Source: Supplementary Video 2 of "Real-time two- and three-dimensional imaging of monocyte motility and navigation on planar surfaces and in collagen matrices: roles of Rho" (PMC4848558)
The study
The authors film primary human blood monocytes moving on flat surfaces and in loose or dense collagen matrices, with or without inhibitors of Rho, ROCK or nonmuscle myosin II, to study cell shape, speed and navigation.

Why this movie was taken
It is part of the basic description of monocytes on a 2D surface, in a gradient of the chemoattractant fMLP; no inhibitor is mentioned. Green is Alexa Fluor 488-conjugated anti-CD14 antibody, which labels the monocytes. Each frame is a 3D reconstruction, viewed from above, of a spinning disk confocal stack (14 z-slices, 1.12 µm steps, 60x objective). Stacks were taken at 12 per min, and the recording represents 20 min. The file may repeat frames, and no clock is printed. A white reference grid is drawn (label: 1 unit = 6.07 µm, presumably one grid square). Arrows mark the axes (x, -y, -z). The direction of the gradient in this view is not stated.

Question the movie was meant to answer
What 3D shapes do monocytes have on a flat surface, and how do these shapes change, if at all, over time?

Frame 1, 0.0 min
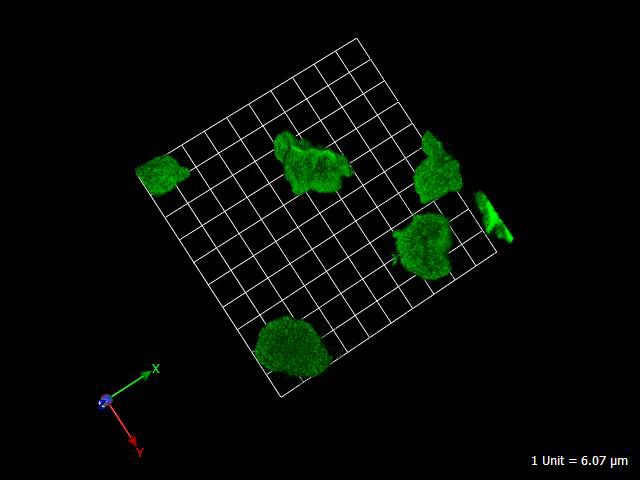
These are primary human blood monocytes on a flat surface, with their plasma membranes outlined by antibody to CD14, a lipid-anchored surface receptor. In leukocytes generally, fMLP binds formyl peptide receptors, which act through Gi. Signalling through Rac and Arp2/3-driven actin assembly then pushes out thin lamellae and ruffles, while Rho, ROCK and myosin II contract and release the rear. With no inhibitor mentioned, this recording should show how that machinery shapes the cells and whether their form stays stable or is continually remade.

The monocytes are already spread and differ widely in shape, as if caught at different stages of protrusion and retraction. The larger ones span roughly 15–20 µm. One is broad and nearly smooth in outline, whereas the central cell is angular, with a knob at one end and a scalloped, CD14-bright ridge along one margin. That ridge is probably ruffled membrane folded up from the surface, since folding stacks more labelled membrane along the line of view. Another cell narrows into a single extension, and a third has small labelled scraps beside its edge, perhaps retraction fibres. The narrow, bright profile at the border may be a cell cut by the field edge. One time point cannot distinguish leading edges from tails, and the gradient direction is not given.

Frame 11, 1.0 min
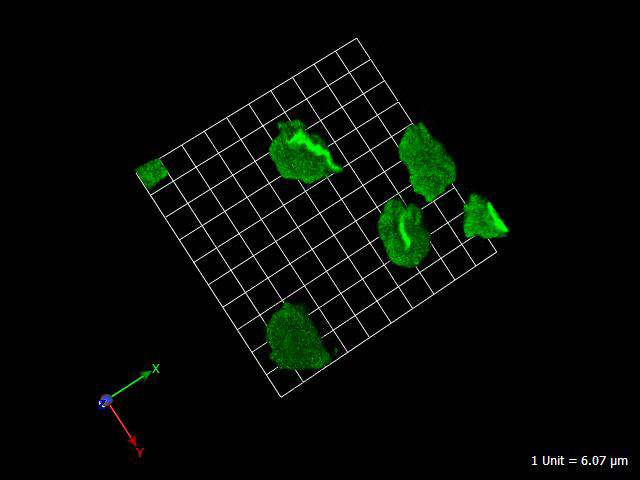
The monocytes are crawling while rebuilding their upper surfaces within tens of seconds. The central cell and its lower neighbour advance about 3–6 µm toward the same side of the field, the corner cell is leaving the volume, and the border cell is entering it. This shared direction fits chemotaxis, although drift could contribute; the cells' unequal displacements and changing outlines argue against drift alone.

The central cell's scalloped margin sharpens into a long, CD14-bright crest, while smooth membrane appears beyond it. Its lower neighbour raises a bright spot by 0.2 min, which extends into a crest roughly 8 µm long by 0.7 min, in a single step between distinct views about 16 s apart. These are probably upright membrane sheets driven by actin assembly, as neutrophil-like cells make: theirs emerge as linear ridges and need no surface to support them (PMC5614560). Contraction could also buckle the surface, and antibody clustering could add signal.

The upper neighbour absorbs its narrow extension into a broad body, while the large pale cell narrows, suggesting that protrusion and retraction are redistributed around each cell. The earlier scraps lay on their cell's advancing side, so they were more likely protrusion tips than retraction fibres.

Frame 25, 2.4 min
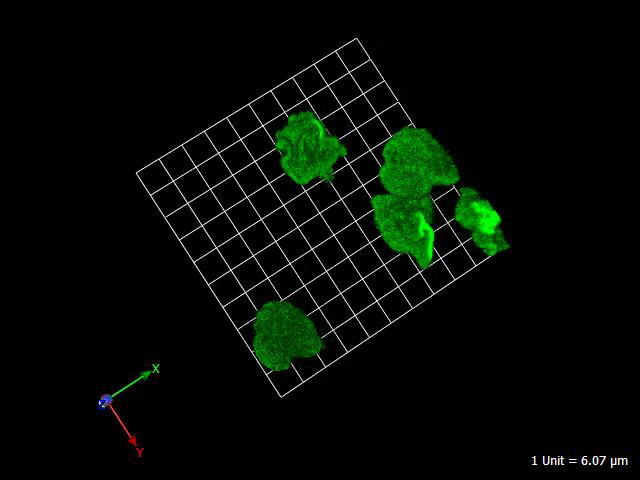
The monocytes remodel more than they travel here: crests fold, shift and collapse within about a minute while the cell outlines change around them. The central cell gains almost no ground. Its long crest kinks, then shrinks to a short arc by 2.4 min, leaving a finely furrowed upper surface and a lobed margin. The lower neighbour's crest shifts about 3 µm from mid-cell to the margin by 1.5 min, unless a new fold replaced it, and that side then tapers to a point.

In the lower neighbour and the border cell, crests lie opposite the side that extends. They may therefore be ruffles swept rearward by actin flow, or rear membrane lifted and buckled by myosin contraction; CD14 alone cannot separate these.

The upper neighbour broadens and meets the lower one by about 1.9–2.2 min, with no visible recoil afterward. The pale cell shifts only 2–3 µm, and the central cell's stall weakens the earlier case for uniform directed migration.

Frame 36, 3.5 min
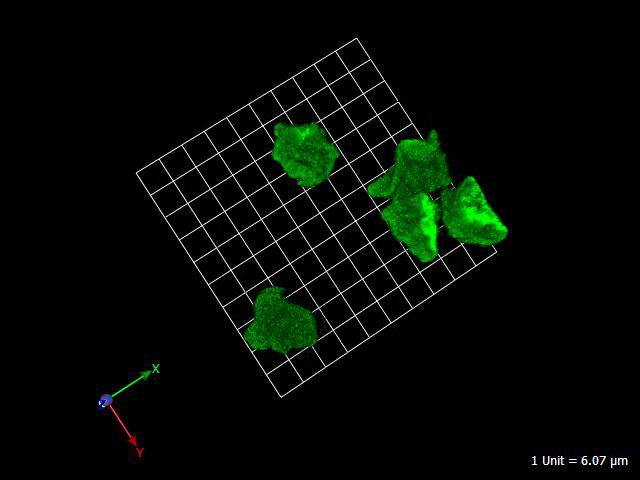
The upper neighbour shows one way a crest can form: its broad, smooth sheet disappears from view as a bright line takes its place. The margin facing the central cell becomes concave by 3.0 min, with a CD14-bright line in the notch. By 3.3 min the line follows most of the margin, now 4–5 µm inside its former position, and by 3.5 min it has largely faded. A short spike remains beside it, and a side arm lengthens slightly, probably held by adhesions. The sheet may have tilted up until it was seen edge-on: in a companion recording from this study, an oblique view shows that a broad sheet narrowing to a bright line from above has become a tall, standing one. Myosin-driven retraction that gathers the margin into a fold would look similar here, since CD14 reports neither height nor force.

The border cell spreads about 3 µm toward the lower neighbour, its crest again opposite the advancing side. The lower neighbour keeps its crest throughout, so these structures can outlast the roughly one-minute turnover noted earlier. The central cell loses its arc and small protrusion and becomes compact. The pale cell extends lobes and moves about 3 µm without a bright crest, so prominent folding is not required for movement. Directions differ between cells, further weakening uniform migration or drift.

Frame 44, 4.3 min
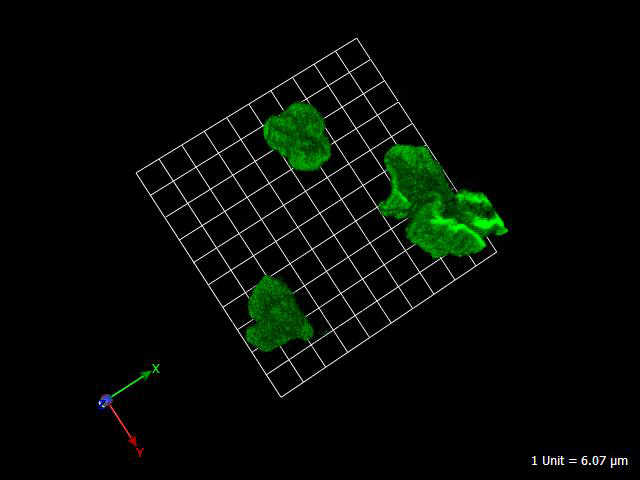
The lower neighbour reverses, so its crest no longer marks a rear. The cell draws in its pointed side, then pushes about 6–8 µm toward the border cell, mostly between 3.8 and 4.0 min. The CD14-bright crest swings with it and lies on the advancing side by 4.3 min. A crest can therefore accompany protrusion, which makes an actin-driven sheet or frontal ruffle more likely here, though contractile buckling is still possible. The border cell narrows where the two meet; it may be retracting on contact or partly overlapped.

The upper neighbour refills its notched margin by 3.7 min, bulging smoothly where the bright line had been, as expected if a raised sheet settles flat again or a new one grows. It then withdraws its spike and shortens its side arm. By 4.3 min its margin is concave once more between lobe and foot, with a bright rim, perhaps an edge under tension between two adhesions or a sheet turning up again.

The central cell resumes movement, about 4–5 µm away from the group. Its bright patch fades as that side expands into smooth lobes, perhaps folded membrane flattening into the protrusion. The pale cell mainly reshapes its lobes.

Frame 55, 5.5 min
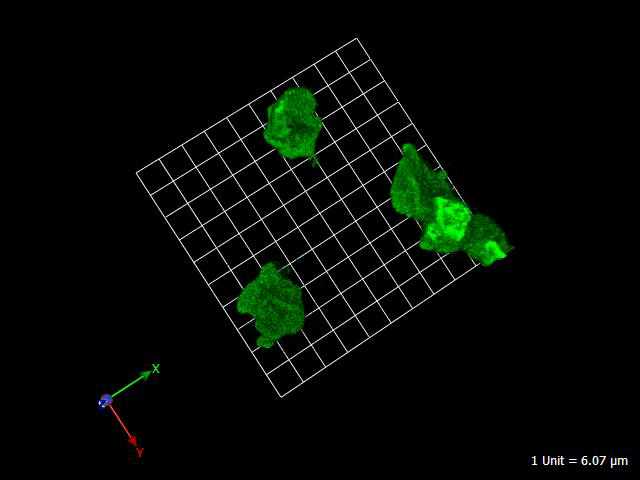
The lower neighbour narrows in outline and its surface becomes a mass of folds. Between 4.5 and 5.3 min its broad sheet shrinks from about 19 to 12 µm across, while the long crest gives way to a CD14-bright cap beside the upper neighbour, then a ruffled ring by 5.5 min. Myosin contraction could have gathered the membrane, or the sheet may have turned upright and joined others; neutrophil-like cells build rosettes from several interleaved sheets (PMC5614560). The view from above cannot show whether the part touching the surface shrank as well. The sheet is lost within about a minute of advancing, and the border cell now occupies some of that ground, smooth except for a bright tuft on its far side.

The upper neighbour fills its concave margin by 4.8 min, growing past the bright rim, which remains as a fading interior ridge. Its opposite side withdraws, leaving a tapered, knobbed end.

The central cell advances another 3–4 µm, regains surface folds and leaves a fine thread behind, probably a retraction fibre. The pale cell withdraws its side point, then extends new lobes without a bright crest.

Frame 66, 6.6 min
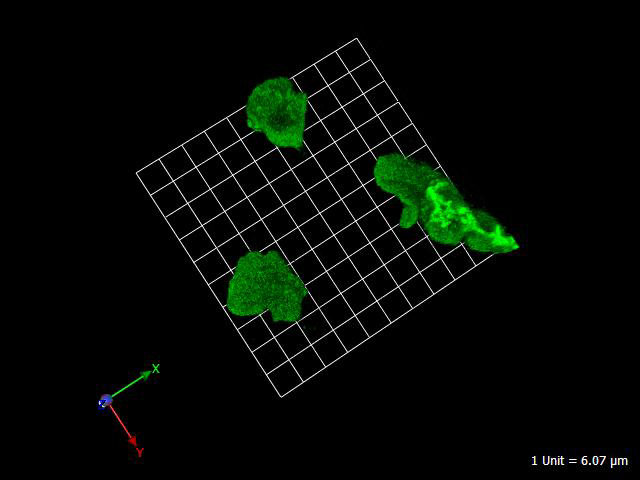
The upper neighbour resolves a competition between two protrusions. It broadens by 5.7 min, then splits by 6.1 min into a top lobe and a side foot. The lobe gains about 4 µm while the foot thins and, late in the interval, draws back about 4 µm into a blunt paddle. A growing front probably drains actin resources and membrane from its rival, or raises membrane tension against it. The margin hollows between them with no bright rim, so a crest does not necessarily accompany withdrawal.

The lower neighbour's ruffled ring opens around a dimmer centre by 6.1 min, then breaks into an irregular band as smooth membrane spreads beside it. This resembles a circular dorsal ruffle or a rosette of sheets dispersing, though contractile folds could look similar. The border cell tapers and forms a lengthwise crest that appears continuous with that band, probably through contact or overlap.

The central cell flattens its folds and moves 4–5 µm further as its thread shortens. The pale cell retracts its foot and merges its lobes into a smooth, broad sheet that expands its outline by about 15%, again moving several micrometres without a prominent crest.

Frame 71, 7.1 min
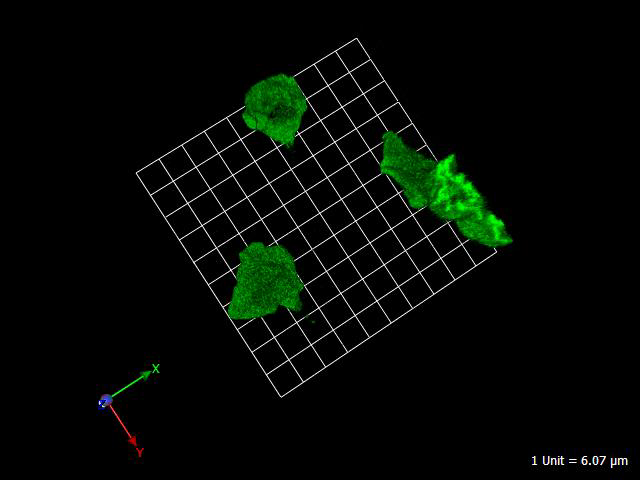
The upper neighbour gives up the front it had just favoured. Its rounded lobe advances about 1 µm by 6.8 min while the side foot shortens, but by 7.1 min the foot is nearly absorbed and the lobe's front has withdrawn into a hollow edge strung between two corners, one pushed several micrometres outward. The remaining corners are probably adhesions holding against contraction. Winning over the foot therefore did not secure a lasting leading edge, as the earlier note might suggest.

The lower neighbour withdraws much of the smooth sheet it had spread, while its CD14-bright folds shift to the opposite margin and jut about 5–7 µm beyond their former limit. They could be protruding ruffles or membrane gathered by contraction. The border cell broadens as its crest shortens and separates from that band, favouring contact over one shared structure.

The pale cell advances about 2 µm at its top and draws in its foot, but one rear corner stays in place, probably anchored. The central cell slows and rounds above a tapered tail.

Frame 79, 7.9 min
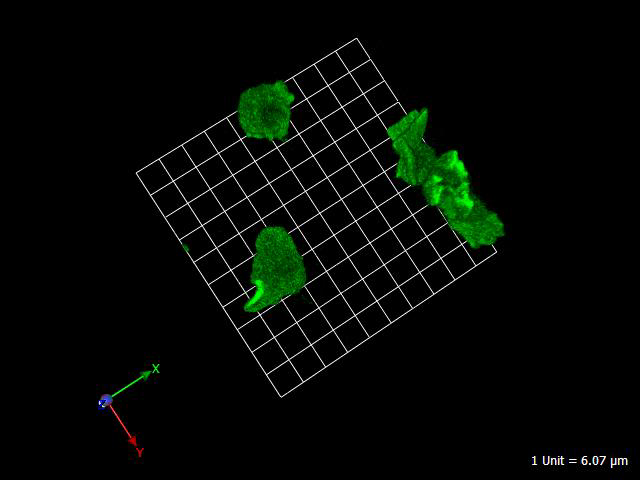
The pale cell finally polarizes: it draws in its foot and narrows from a broad trapezoid into a rounded front with a tapered rear. The front gains about 4 µm, and the long-held rear corner follows by a similar distance. Its outline first shrinks by about a fifth as the flank beside that corner is lost; a CD14-bright crest then appears at the corner's tip by 7.6 min and lengthens to about 7–8 µm by 7.9 min. Membrane may be piling up as adhesions release and myosin contracts the rear, or the flank may be turning upright so that it is seen edge-on. Either way, this once crest-free cell first raises a crest at its rear, not at its protruding front.

The upper neighbour's hollow edge withdraws several micrometres and forms a lengthwise ridge by 7.4 min, which dims as smooth membrane spreads outside it. One corner meanwhile fans out about 8 µm into a pleated, two-pointed front, so that corner was not simply a passive anchor.

The lower neighbour's folds break into patches, while the border cell loses its crest as its pointed end broadens. The central cell absorbs its tail and becomes compact. A fragment at the opposite border is probably another cell's edge briefly entering the volume.

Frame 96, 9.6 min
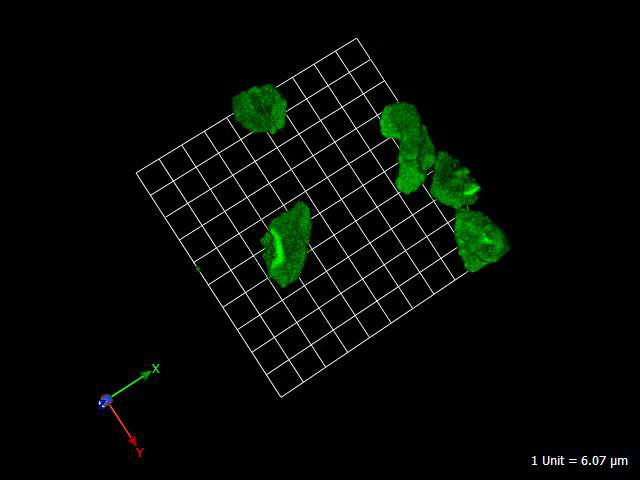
The pale cell completes its rear release and then folds a different margin. By 8.5 min its CD14-bright crest spans the base of the thinning tail, then fades by 8.7 min as the tail shortens. The rear ends about 10 µm further on and the front about 8–9 µm, as expected when contraction follows protrusion. By 9.0 min a new crest lines one flank; smooth membrane then spreads outside it, leaving the ridge inside the cell by 9.6 min. Crests can therefore outlast the edge that made them, so their position is a poor guide to polarity.

The upper neighbour merges its two points into one front, which rounds into a lobe, while its foot re-extends as a spike and broadens by 9.6 min. Its two ends compete again.

The lower neighbour holds its folds until 8.7 min, loses most by 9.0, and keeps a short far-side crest. The border cell fans out and briefly forms a crest as their contact narrows. The central cell withdraws a side lobe and shifts only 1–2 µm, but it now straddles the field border, which may hide part of its movement and of its area. From 8.4 to 9.1 min another monocyte's smooth edge enters near the corner on the pale cell's side and withdraws again.

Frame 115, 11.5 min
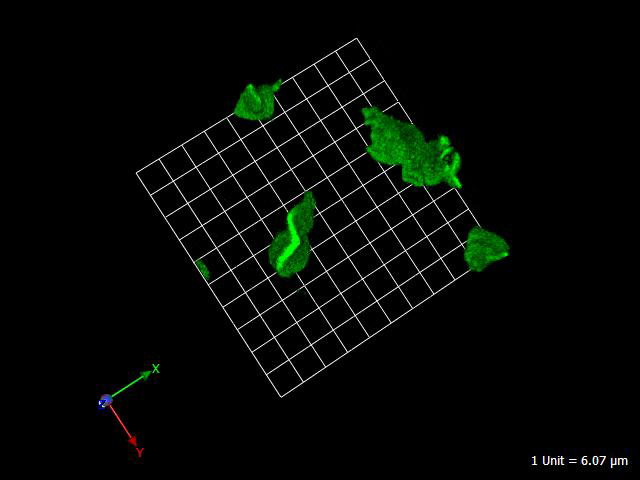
The pale cell broadens and then loses about a third of its visible outline in a single step, as its crests join into one. Smooth membrane outside its CD14-bright crest withdraws by 10.2 min, putting the ridge back on the edge as a second crest forms along the adjoining margin. The cell widens to about 220 µm² by 10.5 min, with a corner between the two crests. By 10.9 min that corner and a trailing spike are gone, leaving a pear-shaped cell of about 150 µm² with one joined crest and a narrow front. So quick a loss fits a broad sheet swinging upright at least as well as contraction gathering membrane into a fold; the view from above cannot separate them. The crest then shifts inward and reaches about 14–15 µm long by 11.5 min, with smooth membrane on both sides.

The upper neighbour loses its foot as the lower neighbour moves against it, and by 10.9 min their boundary is unresolved; CD14 cannot distinguish close contact from overlap. The lower neighbour's withdrawing far end raises a crest by 11.2 min that becomes a loop around a dark hollow, perhaps a cup-like ruffle or contractile folding.

The central and border cells shrink at the field's edges, so part of each has probably left the volume; the central cell still raises a fold and keeps a knobbed arm. Another monocyte's edge enters at the opposite border.

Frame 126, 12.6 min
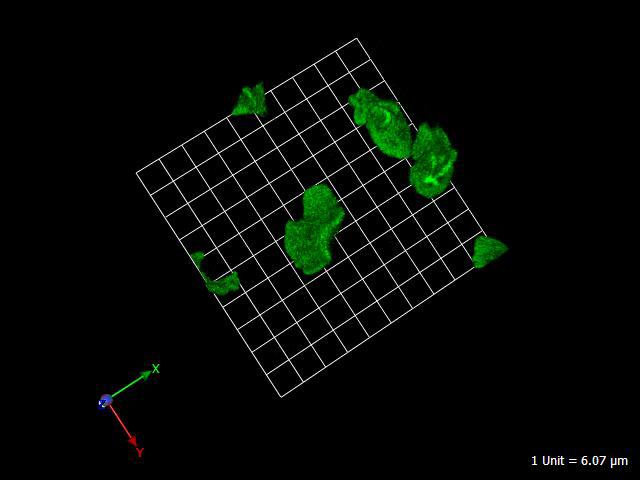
The pale cell spreads again, and its crest fades in the process. Between 11.7 and 12.4 min, the CD14-bright fold moves across the cell to the flank facing the upper and lower neighbours, which advances about 7–8 µm as the opposite flank follows by roughly half that. The cell thus shifts sideways, while its narrow process, on the side it has been advancing toward, opens into a lobe about 8 µm wide; by 12.6 min only a faint ridge remains, and the outline has grown from about 145 to 210 µm². The crest may be a raised sheet that swept across the cell and settled flat, or stored membrane that actin smoothed into the spreading edges; faster actin turnover could also have dissolved it.

The upper and lower neighbours separate to a narrow contact, so their merged outline was reversible. The lower neighbour's loop collapses by 11.7 min; its outer crest and spike then give way to a smooth lobe, stranding folds inside the cell. The upper neighbour becomes ovoid and forms a curved dorsal fold, probably a ruffle. The central cell draws in its arm as it continues to leave the volume. The entering monocyte extends two arms around a hollow edge, probably competing protrusions.

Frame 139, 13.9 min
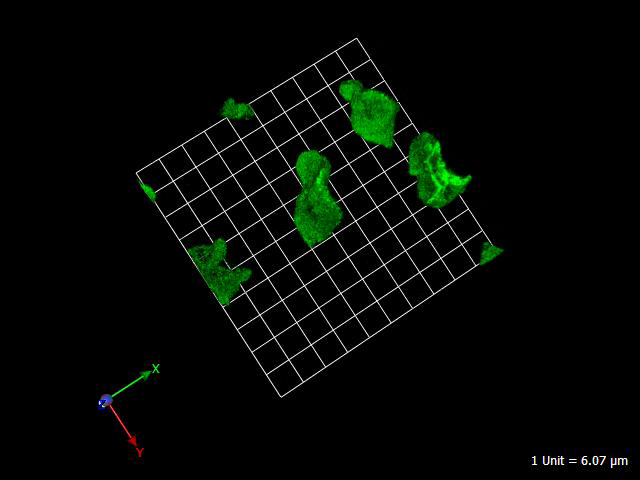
The pale cell drives a narrow front forward while its flank folds. The CD14-bright crest returns by 12.8 min along the flank facing its neighbours; by 13.3 min the body has narrowed by 2–3 µm, and by 13.5 min the crest runs most of its length. By 13.9 min the tip swells into a lobe about 8 µm wide and only a short streak remains in the neck. The front gains about 8 µm and the rear about 6. Crest loss was therefore temporary: the bright line strengthens as the cell narrows and weakens as it widens, as expected if a sheet turns up and down or if folds take up membrane and release it, although CD14 cannot trace either. The leading lobe grows from the process that had narrowed and reopened at the same end, so the cell keeps its direction of travel through the sideways shift and the change of shape.

The lower neighbour loses contact with the upper one by 13.5 min. It raises a crest along a hollow margin beside a persistent arm; smooth membrane spreading opposite leaves branched interior folds. The upper neighbour loses its dorsal fold and rounds one end into a knob. The entering monocyte partly fills the hollow between its arms.

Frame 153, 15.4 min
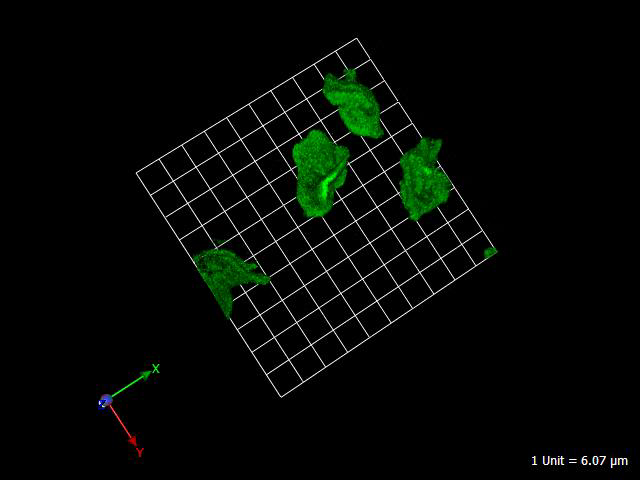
The lower neighbour runs a cycle of narrowing and respreading that shows its folds are reversible. By 14.4 min it narrows around branched, CD14-bright folds and pulls one end into a spike. From 14.8 min smooth membrane spreads on its flanks, and by 15.4 min the folds have largely flattened; its persistent arm has drawn in while another end extends. The folds may be membrane gathered by contraction and released in spreading, or joined sheets that stand up and then settle; actin turnover could equally dissolve them.

The pale cell's front gains about 5 µm and widens from roughly 8 to 13 µm, while its rear follows by about 6–7 µm. The crest lengthens along its concave waist until 14.8 min. Smooth membrane then spreads outside it, leaving it inside the cell again, so protrusion does not always erase a fold promptly.

The upper neighbour opens its knob into a ruffled front with a ridge behind it, as its body narrows, so that knob was not a spent tail. The entering monocyte withdraws one arm and extends the other about 4–5 µm, resolving their competition for now. The central cell, by now a remnant at the upper border, leaves the volume.

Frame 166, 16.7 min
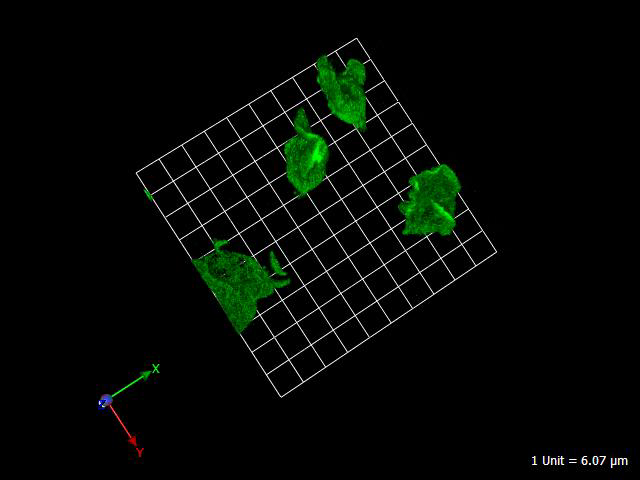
The pale cell breaks down its crest and rebuilds folded membrane nearer its front. By 15.8 min the smooth membrane outside the CD14-bright crest has been drawn in. By 16.0 min the rear crest is gone and a new fold flanks the front, closing into a loop around a dark hollow by 16.3 min and a bright patch by 16.7 min. This resembles a cup-like ruffle collapsing, though contraction could purse the membrane similarly. The body narrows from about 13 to 10 µm, the rear advances 4–5 µm, and the broad front shrinks to a petal-shaped process, so the earlier widening did not last.

The upper neighbour loses its ridge and splits its ruffled front into two arms, probably renewed competition between protrusions. The lower neighbour shifts about 5 µm away from it, smooth at first, then with a scalloped margin and a new crest.

The entering monocyte spreads into its hollow. Slivers appear beside its advancing edge, probably ruffle tips joined by membrane too thin to resolve.

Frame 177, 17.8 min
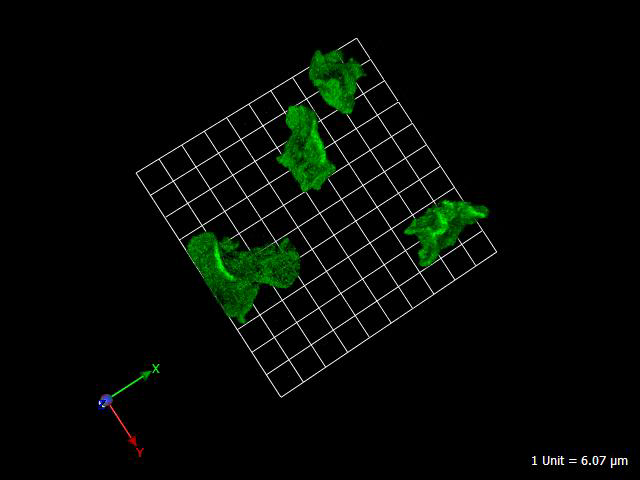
The entering monocyte turns its scattered slivers into a continuous front. They join the cell by 17.1 min and merge into a broad lobe by 17.4, which supports the earlier idea that they were tips of a very thin lamella. The lobe gains about 3 µm while a CD14-bright crest about 8 µm long forms at its base, so one cell protrudes and folds at the same time in different regions.

The pale cell re-expands with little net travel. Its crest runs from flank into process by 17.1 min and kinks at their junction; smooth membrane then fills that concavity, and the process nearly doubles in width as the crest dims, perhaps as stored membrane unfolds.

The lower neighbour withdraws its scalloped margin about 8 µm, narrows around a lengthwise crest and pushes out pointed arms, probably retraction coupled to new protrusion elsewhere. The upper neighbour fills the hollow between its arms as its rear advances about 4 µm, so that competition ended in a shared ruffled front.

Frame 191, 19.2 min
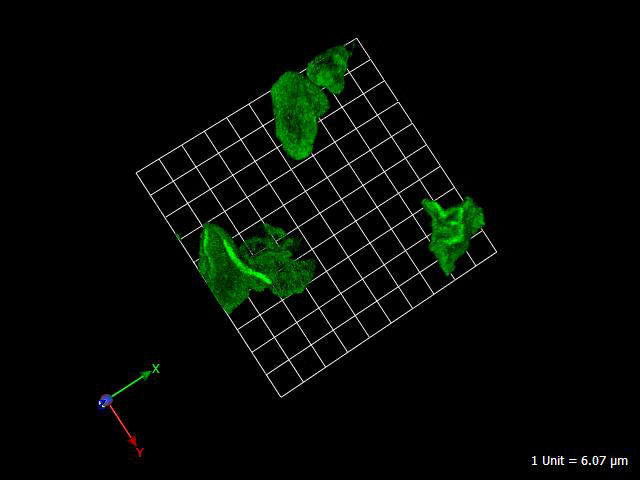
The pale cell switches from folded and slow to smooth and fast. Its flank crest disappears by 18.3 min as the rear corners round off, the narrow process widens into a broad front, and front and rear each advance about 7–8 µm in 1.4 min. Folded membrane may have supplied this spreading, but actin turnover could also have removed the crest. A side bulge appears by 18.7 min and has largely merged into the front by 19.2, close beside the upper neighbour, which is moving toward the border and probably leaving the volume.

The entering monocyte breaks up its lamella by 18.5 min, then regrows it about 4 µm as slivers with gaps, probably very thin ruffled membrane. Its crest shortens, then lengthens to about 15 µm along the lamella's base as the opposite flank draws in, again combining folding with protrusion.

The lower neighbour curls its crest into a hook by 18.5 min, then an angular network. It shortens its older arms while pushing out a new one, so it remodels with little net travel.

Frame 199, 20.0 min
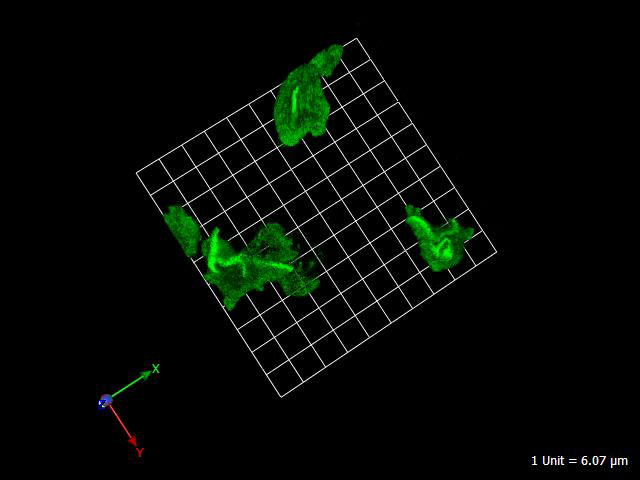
The pale cell turns its side bulge into a second lobe while raising a fold mid-body. The bulge spreads rearward, and by 20.0 min a notch separates the lobe from the old rear, which has advanced only about 3 µm. A CD14-bright crest about 7 µm long appears by 19.7 min, away from any retreating margin. Folds therefore need not start at an edge; local actin ruffling or cortical contraction could raise one there. The upper neighbour dwindles to a narrow process against its front as it leaves the volume.

The entering monocyte draws in its flanks, leaving a pointed foot. Its two crests meet, then kink into a branched network, while one end extends 5–6 µm into the lamella, probably as the body follows its front.

The lower neighbour withdraws its spike, extends a crested arm about 4 µm, and condenses its folds into a small loop. Another monocyte enters, its bright edge smoothing as it spreads. To the end, these monocytes have no fixed shape: folds and protrusions remodel within about a minute.

